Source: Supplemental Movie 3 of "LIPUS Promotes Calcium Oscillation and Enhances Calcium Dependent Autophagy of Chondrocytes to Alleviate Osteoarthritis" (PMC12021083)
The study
The authors apply low-intensity pulsed ultrasound (LIPUS), a mechanical stimulus used as physical therapy, to mouse chondrocytes (cartilage cells), mice with surgically induced osteoarthritis and living zebrafish, and examine calcium signalling, autophagy and cartilage state.

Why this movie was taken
It is the living-animal part of the calcium imaging. A GCaMP6s transgenic zebrafish larva, 5 days post fertilization, was anaesthetised with tricaine and fixed in low-melting-point agarose in a confocal dish, with the LIPUS probe in the dish and egg water as the medium. Green is GCaMP6s, brighter when intracellular calcium rises. The authors observed the cranial region and measured five chondrocytes of the ceratohyal cartilage; no structure is labelled in the two frames seen. Single panel; a corner label gives the phase ("Before LIPUS" in the first frame, "After LIPUS" in the last). LIPUS: 1.5 MHz, pulsed at 1.0 kHz, 30 mW/cm2, 20% duty cycle. The methods state one image per second; the printed clock runs 00:01 to 01:59, marked h and min, which may really be min and s. No scale bar is seen.

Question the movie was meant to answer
Does the calcium signal in chondrocytes of a living larva differ before, during and after LIPUS, and if so, how?

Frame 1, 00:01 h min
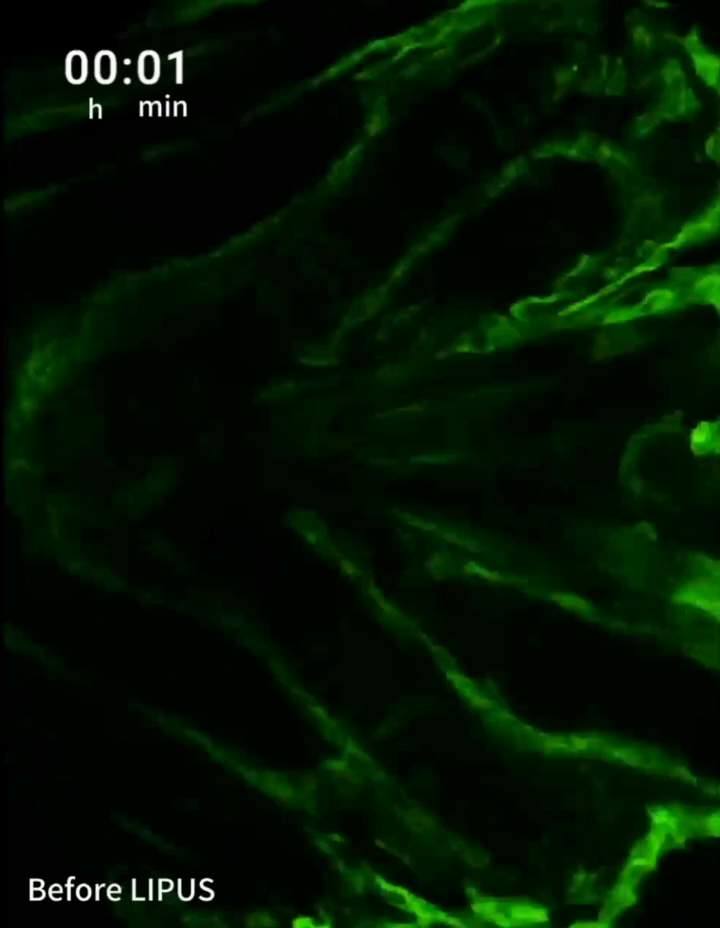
The lower head of an anaesthetised five-day larva is at rest, before any ultrasound. The tissue forms a rounded arch with paired bands diverging behind it, which fits a jaw arch in front and hyoid structures, including the ceratohyals, further back. That assignment is my guess from the shape.

In larval zebrafish, ceratohyal chondrocytes stack like coins within a stiff matrix and a thin perichondrial sheath, forming rods that jaw muscles pull on during feeding and breathing. Chondrocytes keep cytosolic calcium low by pumping it out of the cell and into the endoplasmic reticulum. In other work, deformation opens channels such as Piezo1 and TRPV4, and the entering calcium can trigger release from stores. GCaMP6s brightens as it binds that calcium and dims over seconds as calcium is cleared. LIPUS will test whether a gentle pulsed force engages such a response in intact cartilage; tricaine should quiet nerve-driven muscle activity, a competing source of force.

At baseline, the arch and the borders of the bands glow faintly, their interiors are nearly dark, and the tissue further back is brighter. Those differences may reflect reporter expression or depth as much as calcium, and one frame cannot show whether cells are already flickering. I cannot identify individual chondrocytes here.

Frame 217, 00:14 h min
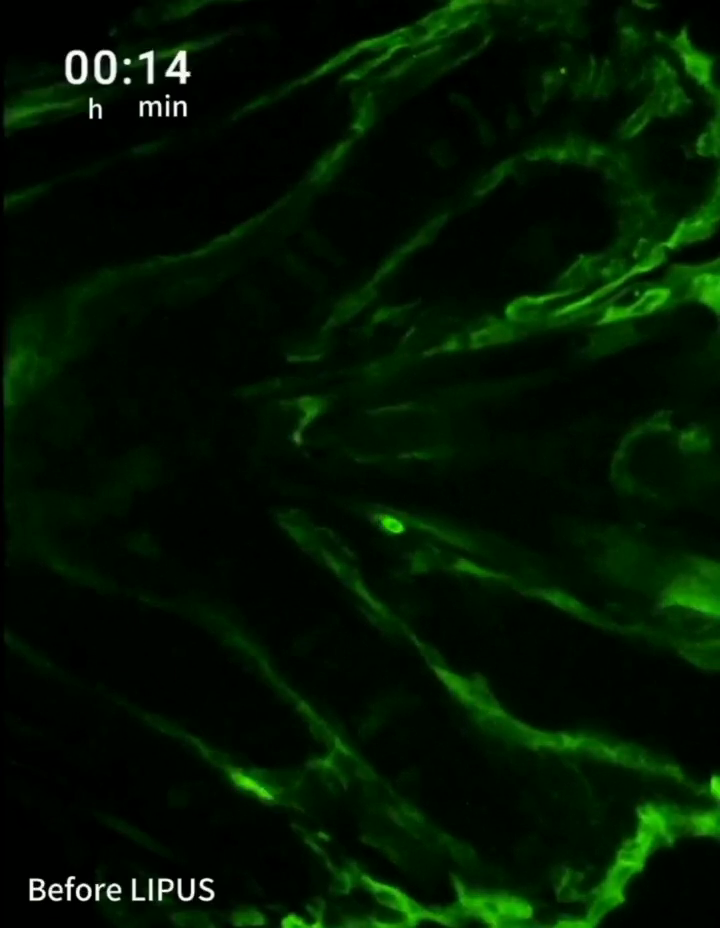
Before any ultrasound, scattered single cells already raise their calcium while most of the tissue stays steady. A thin process beside the rear part of a band brightens near 00:02 and is nearly gone by 00:04, and flat cells on both front borders fire around 00:05. A small cell beside one band is lit from about 00:10 to 00:14, and an oval cell at the front of an inner band from 00:12. At 00:14 a forked cell near the midline and a short stretch of an outer strand join them. Brief calcium entry or store release followed by pumping fits these rises.

Cells switch on and off within a single clock unit. One image per second could not show that if the units were seconds, so the printed hours and minutes are probably right.

The head has also drifted slowly forward, so the newest cells may partly have come into focus.

Their shapes and positions suggest skin, connective-tissue or perichondrial cells rather than chondrocytes. Faint crossbars within one band resemble stacked chondrocytes and remain dim, so any LIPUS effect must exceed this sporadic background.

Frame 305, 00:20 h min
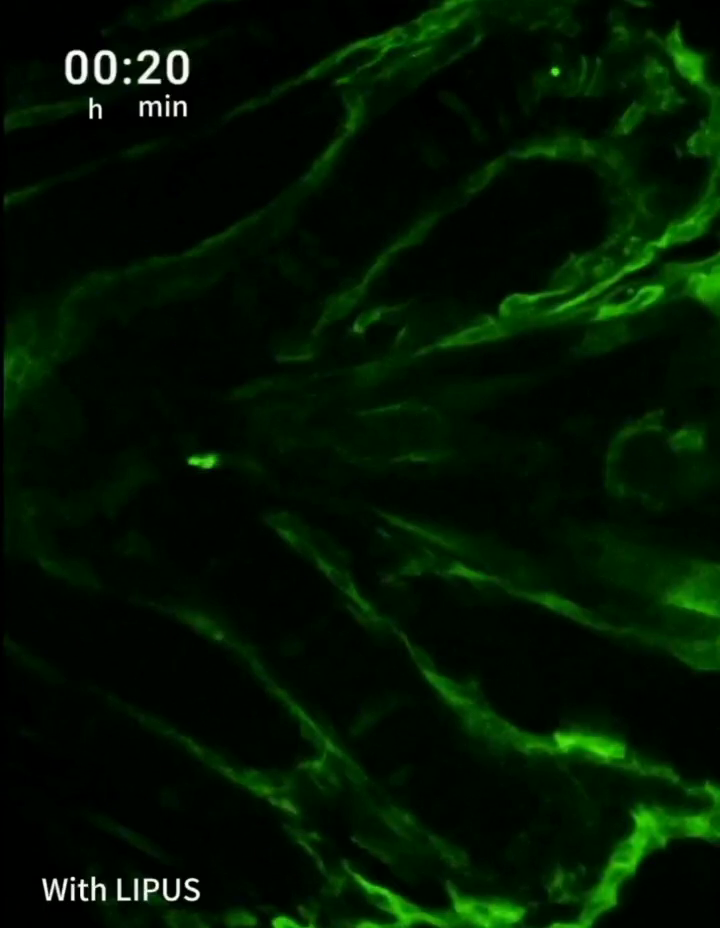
A cell in the presumed cartilage raises its calcium strongly before any ultrasound. A block-shaped cell at the end of one crossbar stack fills at 00:14–00:15, dims, and fills again from 00:16 to 00:18, while the adjoining crossbars stay dim. Its place fits a chondrocyte, though a neighbouring sheath cell is possible. Such pulses therefore belong to the baseline.

Calcium activity is already climbing: the second ten clock units hold about twice as many detectable pulses as the first ten. A segment on the rear border of one band lights at 00:17, dims by 00:18 and lights again at 00:20; having fired before the ultrasound, it cannot be credited to LIPUS. The forked midline cell flashes at 00:15, 00:16 and 00:19 in the same place, so it is probably a resident cell with repeated pulses. A small midline spot instead lies further forward each time, suggesting a migrating cell.

The LIPUS label appears at 00:19, just after a small tissue jolt with brighter outer strands, perhaps a muscle twitch. About one clock unit of stimulation is too little to judge a response.

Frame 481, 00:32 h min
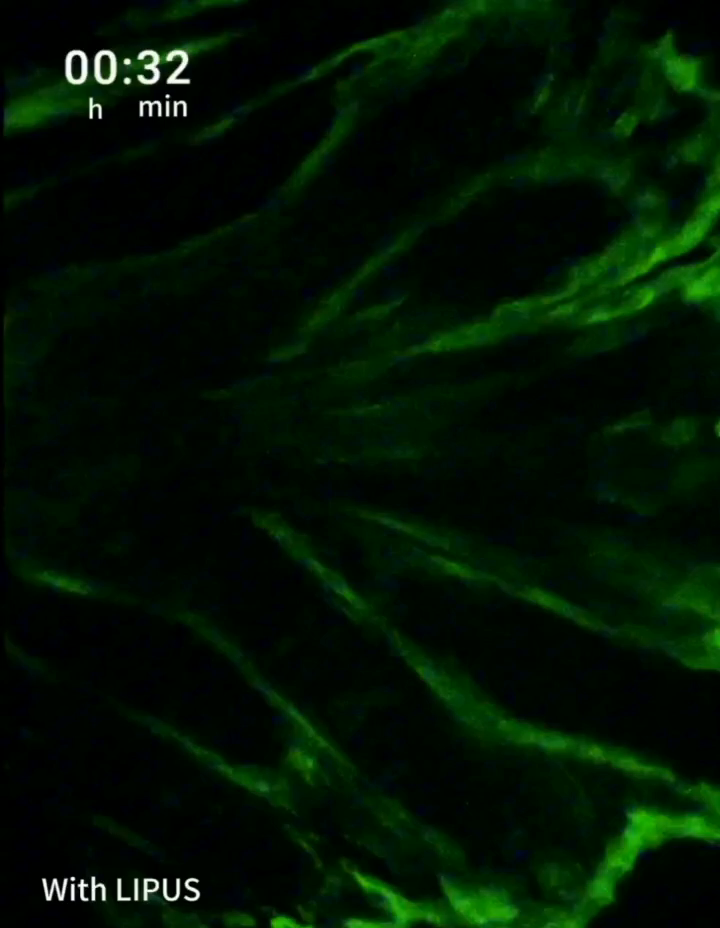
During the first 12 clock units of LIPUS, calcium pulses become denser but stay brief and confined to single cells. About 47 detectable pulses occur per ten clock units, against 29 in the ten before. Activity was already climbing before the label changed, so LIPUS cannot yet be credited.

A flat cell on one band's front border lights at 00:22, an angular cell between bands at 00:25–00:26, and the swollen bend of the inner-band border fills broadly at 00:25. At 00:28 the rear border fires just forward of the 00:20 segment and roughly abutting it, so a neighbouring sheath cell is likely; local signalling or independent firing could explain it. A compact body near the midline stays bright from 00:20 and creeps rearward by 00:24, which suits a migrating cell better than a calcium pulse.

Inside one band, a crossbar that may be a chondrocyte brightens modestly around 00:24 and is faint again by 00:26, too little to credit to LIPUS.

At 00:32 fine outlines blur as the tissue jolts and the outer strands brighten, so a muscle twitch probably moved the focal plane.

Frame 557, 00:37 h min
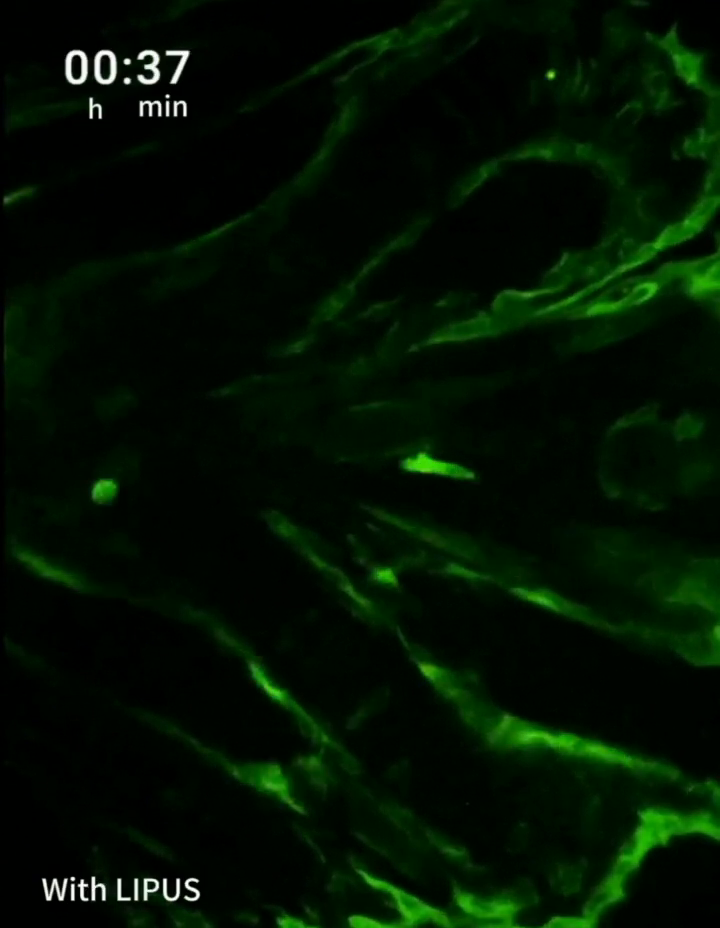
Calcium activity in the lower head becomes its densest so far: late in LIPUS the sheath and connective-tissue cells pulse nearly twice as often as early in it, and about three times as often as just before. The pulses remain brief and scattered over many cells, so more cells are recruited rather than any cell staying active. LIPUS could drive this, but activity was already rising before the stimulus.

Outlines sharpen again just after 00:32, which supports a brief movement as the cause of that blur. Flat cells on the outer strands and front borders fire around 00:32–00:34. An angular cell where an outer strand meets a band, and the front of a swollen inner-band border, brighten from about 00:36 to 00:37 without moving, which fits a real calcium rise.

A compact cell near the midline at 00:34–00:35 is gone by 00:36; at 00:37 an elongated cell and, farther forward, a round one stand out. These may be migrating cells or cells in transit.

The chondrocyte-like crossbar brightens clearly but briefly around 00:36 and is faint again by 00:37, while its neighbours stay dim.

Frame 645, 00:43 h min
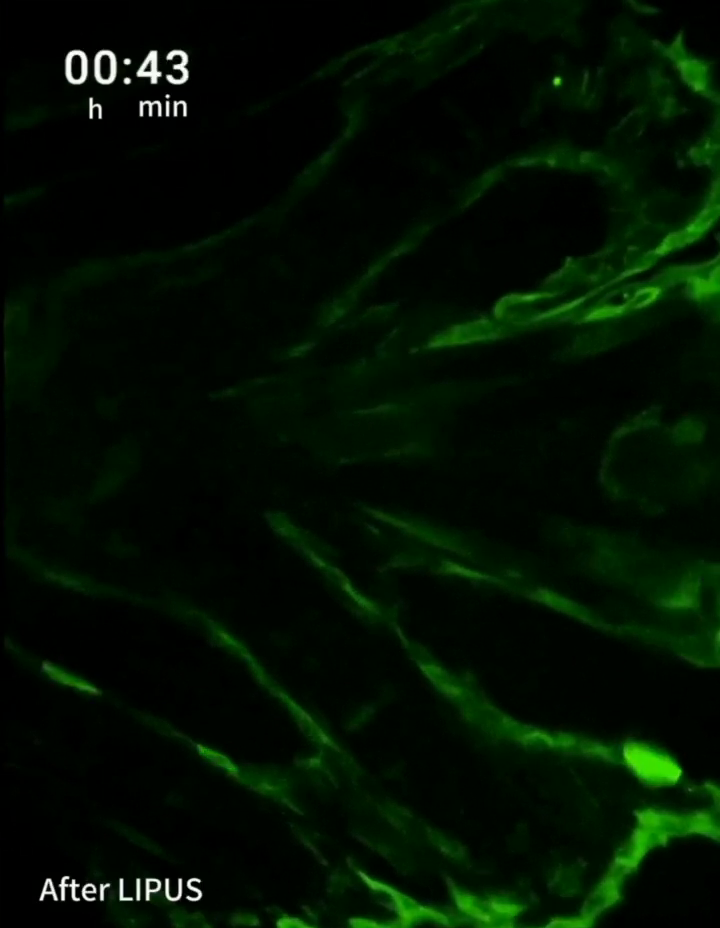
Ultrasound ends at 00:40 after about 20 clock units, a usual therapeutic length if the clock is in minutes (20 min at these settings in rats, PMC10943805). The dense single-cell activity continues to that boundary and beyond it, declining only modestly rather than stopping with the stimulus.

The largest events look like paired muscle. On one side of the midline an elongated strip and a patch fill at 00:38 while the tissue jolts; on the other side a mirror-image strip and broader patch light together at 00:39, fade, return at 00:41 and are dark by 00:42. Mirror-image, all-at-once firing favours muscle over a sheet of connective tissue, and the place fits the sternohyoid, which in adult zebrafish runs from the pectoral girdle to the hyoid midline (PMC2270811). The firing spans the end of LIPUS, so stimulation was not needed for the last flash.

A compact cell at the rear of a band border flashes at 00:40 and again at 00:43 in the same place, so not every compact flash is a cell in transit. The elongated midline cell shifts forward by 00:38, which fits migration. The cartilage-like crossbar is faint.

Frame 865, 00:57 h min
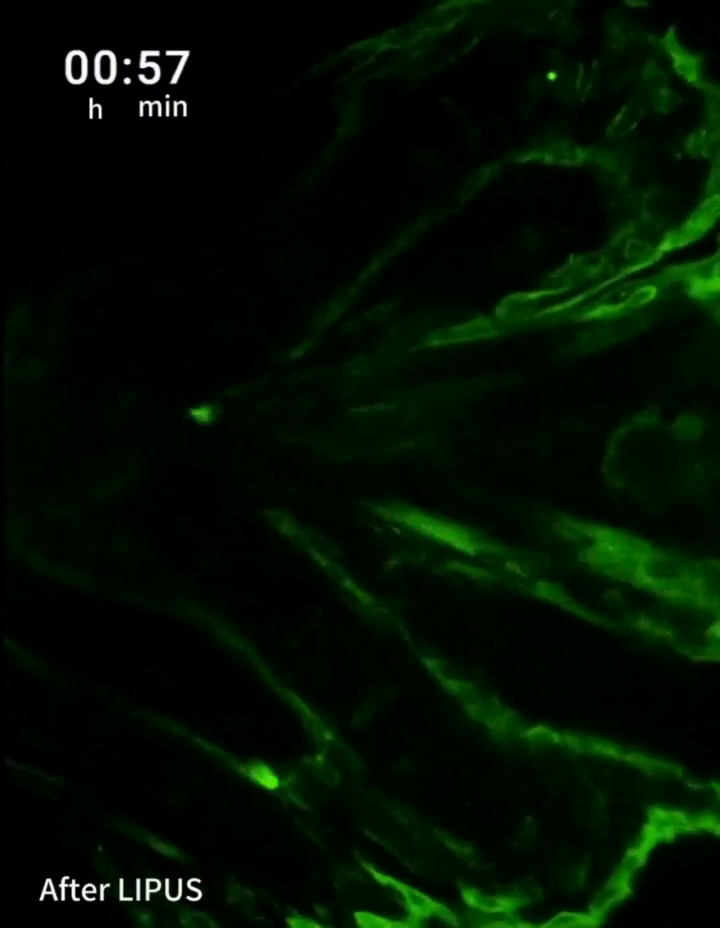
Over the roughly 16 clock units since LIPUS ended, single cells keep pulsing about two to three times as often as before it, though no cell stays raised. A presumed chondrocyte joins in: an oval cell inside the rear part of one band fires at 00:47, 00:48, 00:49 and 00:55, and the slender crossbar of the same band flashes at 00:54. Both sit in place against dark surroundings, so calcium is a better explanation than focus alone.

The presumed muscle beside the midline also keeps firing. The strip and patch on one side light at 00:48, 00:55 and 00:57, and their mirror images at 00:49 and 00:57. The crossbar's flash and the oval cell's last pulse coincide with firing on their side, so muscle may load or shift these cells.

The angular cell between the bands brightens at 00:47, the compact rear cell fires again at 00:48 and 00:51, and a cell near the junction of an outer strand and a band is strong at 00:54 and 00:57. A compact body near the midline moves progressively forward from 00:50 to 00:57, as a migrating cell would. The front arch fades broadly, probably from slow focus drift.

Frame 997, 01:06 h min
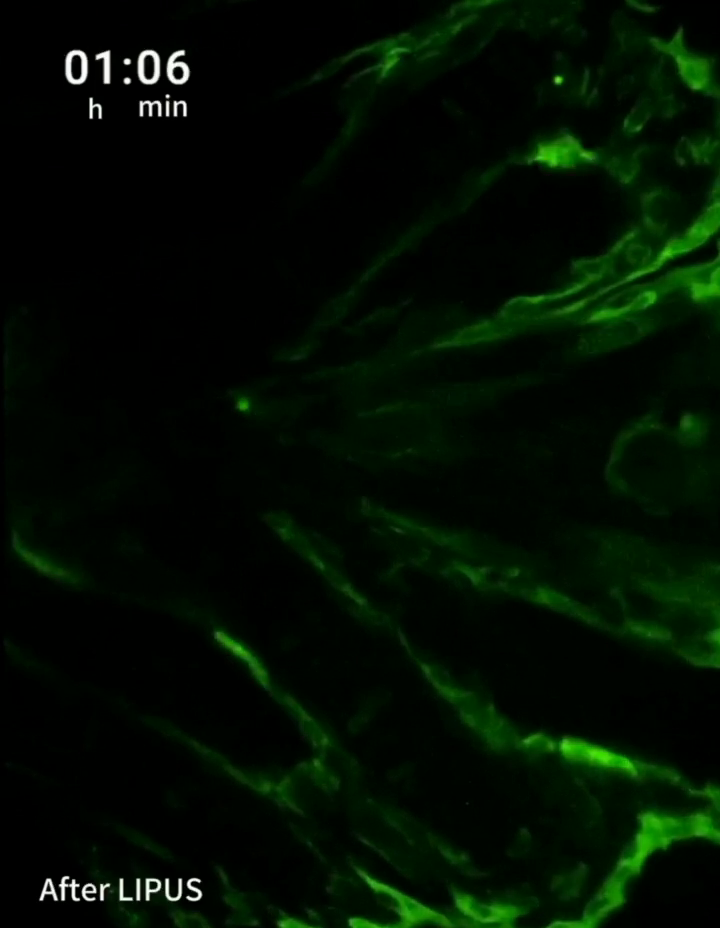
Individual cells along the tissue borders keep raising calcium about 25 clock units after LIPUS, and several are active together at 01:06. A block-shaped cell on an inner-band border brightens partly at 01:00, settles by 01:03, then fills strongly at 01:06. Its sharp ends and dim neighbours show a rise largely confined to one cell, without visible spread. A flat cell on a band's front border also fires at 01:00 and 01:06, while an irregular cell at the opposite band's bend and a strip of the front arch join at 01:06. Distant cells firing together could share a mechanical trigger or coincide by chance; one such moment cannot establish a delayed LIPUS effect.

The presumed muscle strip and patch fire again at 01:02 and 01:03, but are dim at 01:00 and 01:06 when these sheath-like cells fire, so those pulses need no visible muscle activation. The crossbar in the adjoining band brightens faintly as the patch lights at 01:03; otherwise the presumed cartilage interiors are dark.

The compact body near the front of the midline lingers and ends slightly farther back, changing shape as it does, so it has stopped its forward advance.

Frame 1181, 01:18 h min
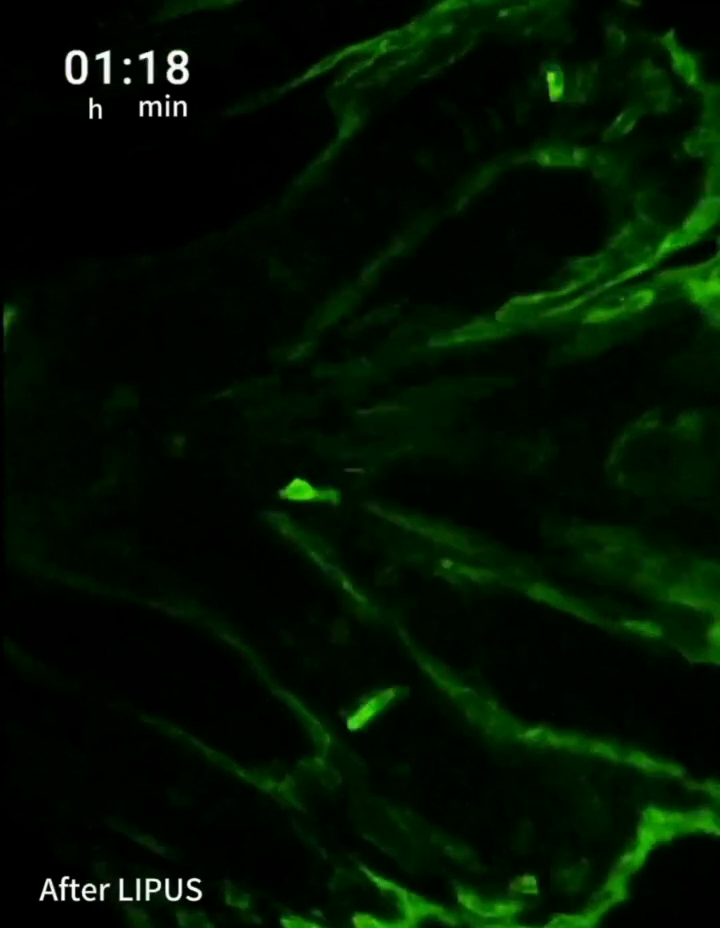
Cells within the presumed cartilage pulse strongly, more than 30 clock units after LIPUS. A slender crossbar cell lights at 01:14, is dark by 01:16 and fills more strongly at 01:18; an oval cell farther back in the same band joins at 01:14, and the block-shaped cell beside the opposite crossbars fills at 01:18. Their crosswise or stacked position fits coin-like chondrocytes.

These pulses accompany muscle. Two tapered cells beside an inner band fill together at 01:08 and are dark at once, and their mirror images fire at 01:12 and 01:14 as the tissue shifts. A larger jolt comes just before the 01:18 pulses. Muscle load could therefore open mechanosensitive channels in chondrocytes, as pressing on isolated ones does (PMC5279942); movement into focus or spontaneous firing could contribute, and delayed LIPUS is only one further possibility.

The sheath-like cells active at 01:06 mostly dim by 01:08; one at a band's bend brightens again at 01:10.

A compact midline cell creeps rearward from 01:08 to 01:18, about two cell lengths, changing from bilobed to round to tailed. If the clock is in minutes, this is a leukocyte-like crawling pace.

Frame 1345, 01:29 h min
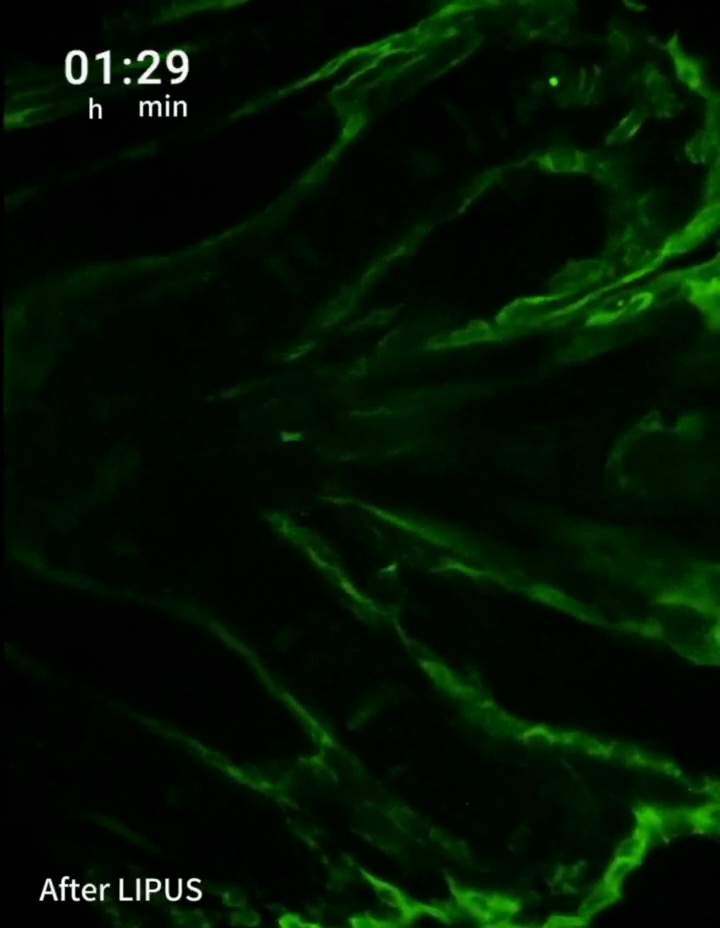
The calcium pulse in the presumed cartilage proves brief and confined to single cells. The slender cell across one band drops from strong signal at 01:18 to a faint outline by 01:20, and that outline stays in place through 01:29. The cell therefore stayed in view while its calcium was probably pumped out or back into stores, which weakens focus shift as the explanation. Neighbouring crossbars do not light in turn, so nothing suggests spread through the stack.

The block-shaped cell beside the opposite crossbars also goes dark, leaving the tiny bright spot that has sat beside it all along. Such a steady point is not a calcium pulse; a granule or cell remnant is possible.

Elsewhere activity becomes sparse: the cell at a band's bend fires at 01:20 and fades, and a flat cell on the opposite arch border flashes at 01:27. Muscle interrupts it, with outer strands brightening and the tissue jolting near 01:22, and again from about 01:29.

The bright midline cell slides rearward along the front of the inner band from 01:19 to 01:22, splits into two bodies on the way, then dims into small fragments, as a crawling cell leaving focus would.

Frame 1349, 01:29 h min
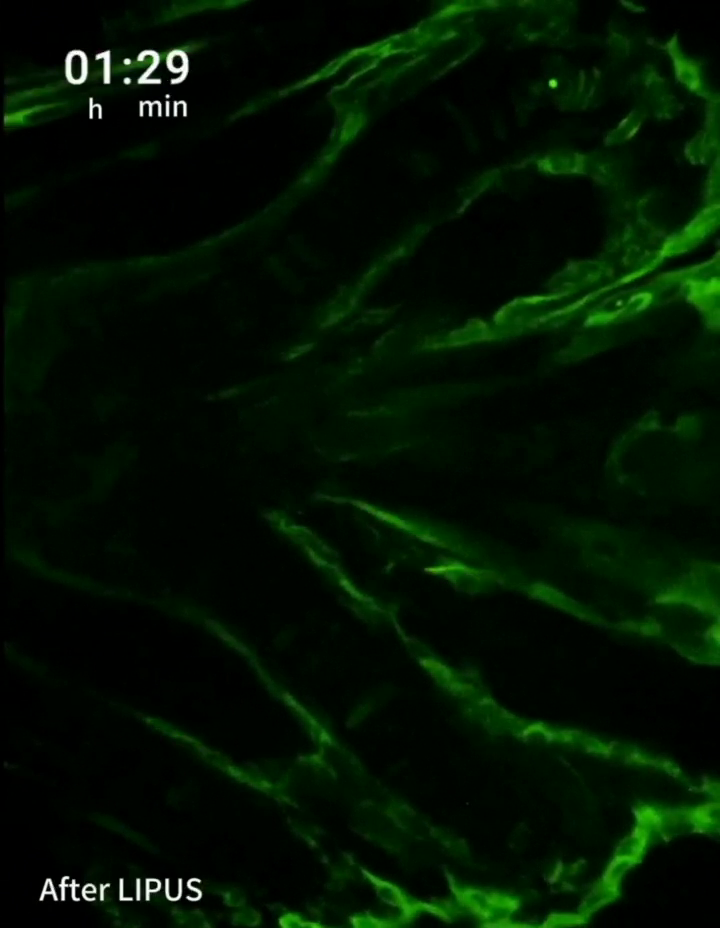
One sheath-like cell raises its calcium within a fraction of a clock unit, roughly 50 units after LIPUS, while its neighbours on the same border change much less. It sits at the front end of an inner-band border, where a faint wavy outline becomes a bright pointed tip with a broader body filling behind it. The cell stays in place, so rapid calcium entry or store release is the likelier reading. Similar single-cell pulses preceded the ultrasound, so this one needs no LIPUS effect.

The rise falls within a muscle episode: since the start of 01:29 the tissue has been pulled slightly out of its resting place, and the outer strands and the tapered inner-band element carry extra signal. Stretch could have triggered the cell, and the small shift in focus could add to its brightness, since the strand beside it also sharpens.

The compact midline fragment disappears over the same step, and the small one between the bands almost does. With the tissue displaced, either clearance of calcium or a slight loss of focus could do this.

The slender presumed chondrocyte stays faint and the opposite crossbars show no strong rise, so the cartilage shows no second pulse here.

